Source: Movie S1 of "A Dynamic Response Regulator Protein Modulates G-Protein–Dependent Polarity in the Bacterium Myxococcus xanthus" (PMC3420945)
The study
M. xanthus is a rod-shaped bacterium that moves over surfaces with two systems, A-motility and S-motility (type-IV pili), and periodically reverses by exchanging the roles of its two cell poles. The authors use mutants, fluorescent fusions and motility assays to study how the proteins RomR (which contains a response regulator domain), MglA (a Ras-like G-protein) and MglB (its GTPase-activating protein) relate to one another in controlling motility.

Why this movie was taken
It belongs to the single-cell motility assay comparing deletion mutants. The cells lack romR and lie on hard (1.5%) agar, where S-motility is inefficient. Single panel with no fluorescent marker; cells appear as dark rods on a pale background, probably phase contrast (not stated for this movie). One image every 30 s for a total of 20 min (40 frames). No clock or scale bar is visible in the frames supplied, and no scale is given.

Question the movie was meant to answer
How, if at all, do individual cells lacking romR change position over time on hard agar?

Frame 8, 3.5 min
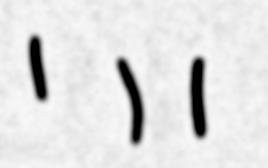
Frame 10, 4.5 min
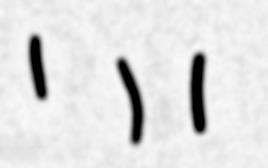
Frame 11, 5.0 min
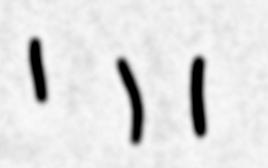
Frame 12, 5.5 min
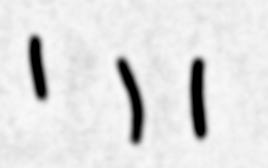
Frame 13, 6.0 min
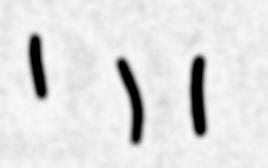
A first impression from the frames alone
The cell's excursions are one-sided: it slips out in the same direction each time and returns to about its starting place without clearly going behind it. Seen in frames: after 3 min at rest, the cell slides out toward the same pole at about 4.5, 7.0, 10.5, 12.5, 16.5-17.0 and 19.0 min. In between it returns wholly or partly, and its start position acts as a rear limit. Symmetric passive jiggling, or a cell pulled equally often from both poles, should also carry it behind the start. Inference: the cell has a rest position, with a force from one pole (a few Agl/Glt complexes or a pilus) acting against an elastic restoring element such as an adhesion or slime tether. Some polarity of force might then survive without RomR while persistence is lost. The notes treat the steps as back-and-forth and do not point out this one-sidedness. It is one cell and the excursions are few.

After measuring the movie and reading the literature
One mutant cell jerks out mostly one way
One of three bacteria lacking romR slides repeatedly toward one end and back without going behind where it began, but chance gives such a record about one time in ten, even non-moving control cells can show it, and the paper already reports limited back-and-forth movement.

The claim needs tests that cannot be run here: motor-less, pilus-less or killed romR cells, many romR cells, and faster imaging. What follows concerns one of three romR cells, and its cause is untested.

A cell without romR should have trouble deciding which end is its front. The question was whether this cell still moves out the same way each time, pushed from one end and pulled back by a tether.

The movement is seen. The right-hand cell rests for 3 min, then slides lengthwise as a whole rod, up to 11.7 px (about 15% of its length), while its middle neighbour stays within 0.8 px. The left cell moves less, and to both sides. In S4, where mglA is also missing, 4 of 4 cells show only 0.2-0.3 px SD, so drift or tracking error is unlikely.

The cell never goes behind its start, but it does not keep returning to it: from 10.5 min on it comes no nearer than 2.3 px. Whether its rear limit really creeps forward is unsettled, since random walks with its steps show similarly rising minima a third of the time.

One-sidedness is weak evidence. Random signs on its own steps give a one-sided path in about 10% of trials. Only the first seven frames act as a limit, and the skew vanishes without the last seven frames. Staying on one side of the start also occurs in 2 of 4 romR mglB cells and 2 of 4 non-motile cells. The repeated out-and-return pattern appears in none of 9 cells in the other movies.

One measurement goes against a plain random walk: the cell is drawn back to a mean (P 0.035; P 0.004 in frames 8-33), and so are 4 of 6 moving cells at P<0.05. Alternating reversals or an elastic attachment could both do this; noise produces it in still cells, and one S3 cell shows it while moving both ways. It does not show a force from one pole.

The paper says romR cells make limited back-and-forth movements, kept without pili and lost without the AglQ motor. Figure 5A sums distance regardless of direction. It shows residual asymmetry, FrzS at one pole in 88% and MglB still polar, but AglZ diffuse in 96%. Elastic coupling of gliding motors has been argued elsewhere.

My inference: leftover gliding-motor activity with frequent short reversals, about 50%; elastic or confining attachment, 25%; residual polarity, 18%. The behaviour itself is already in the paper; only a weakly supported directionality is added.

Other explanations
1. Force with an elastic tether or confining adhesion (first reader's idea; direction of force fixed or not), about 25%. For: mean reversion above noise in the right cell and in S3 cells 1 and 3; a 9.4 px return within one 30 s interval; elastic motor-substrate coupling argued from collisions and beads. Against: S3 cell 1 reverts but goes both ways, so confinement need not be one-sided; later returns stop short of the start; several returns take 1-2 min; S2 shows motor-driven steps up to 23.9 px per frame (scale may differ). No recoil curve is resolvable at 30 s.

2. Residual front-rear polarity with frequent reversals and net creep, no elasticity, about 18%. For: unipolar FrzS in 88% and polar MglB in romR cells. Against: rising minima occur in 33% of sign-flipped walks; one cell; the left cell lies mostly on the other side; AglZ, the A-motility marker, is diffuse in 96%.

3. Type IV pilus retraction, about 3%. Against: hard agar; movement persists in romR pilA.

4. Passive jiggling, drift or tracking error, about 4%. Against: still neighbour, 4 of 4 S4 cells still, motion confined to the axis. No killed-cell control exists, and S4 is a different field.

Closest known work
Nearest: PMC3420945 (source, opened): same strain, assay and back-and-forth movement, with motor genetics. What is left as new is only the per-cell directional analysis, which is weak. PMC3441718 (Keilberg 2012, opened by passages): romR cells show no single-cell movement on 1.5% agar and very limited on 0.5%; differs from the movement here. PMC4014417 (Balagam 2014, opened by passages): elastic coupling of gliding motors to substrate from modelled collisions and trapped beads; not whole-cell recoil or romR. PMC6992375 (opened by passages): aperiodic basal-membrane height changes in gliding cells, also without AglQ; height, not lengthwise sliding. PMC10329633 and PMC3858216 (opened by passages): polarity module and Agl motor; nothing on this behaviour in the passages read. PMC10803039 (search result only, not opened): model of mechanosensitive reversal. A recalled paper on gliding mutants with high reversal frequencies and small displacements was searched for and not found, so it is not used as evidence.

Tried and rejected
Stage drift (middle cell and background fixed); shared motion of left and right cells (r -0.09, steps 0.08); shape change mistaken for motion (length constant); repeated frames (none flagged). AR1 null centred on the first frame gave P 0 but was discarded because it assumes the start is the rest position. Free-mean AR1 skew tests gave p 0.009 to 0.023 on all frames and 0.003 to 0.007 from frame 8, lost on dropping frames 34-40 (p 0.89). The same skew test gave p 0.03 in an S3 cell and in a non-motile S4 cell, so it is weak among 12 cells. I first read the rising minima (Spearman p 0.007) as a creeping rear limit; that p ignores serial correlation and a random walk matches it 33% of the time. Physical scale could not be set.

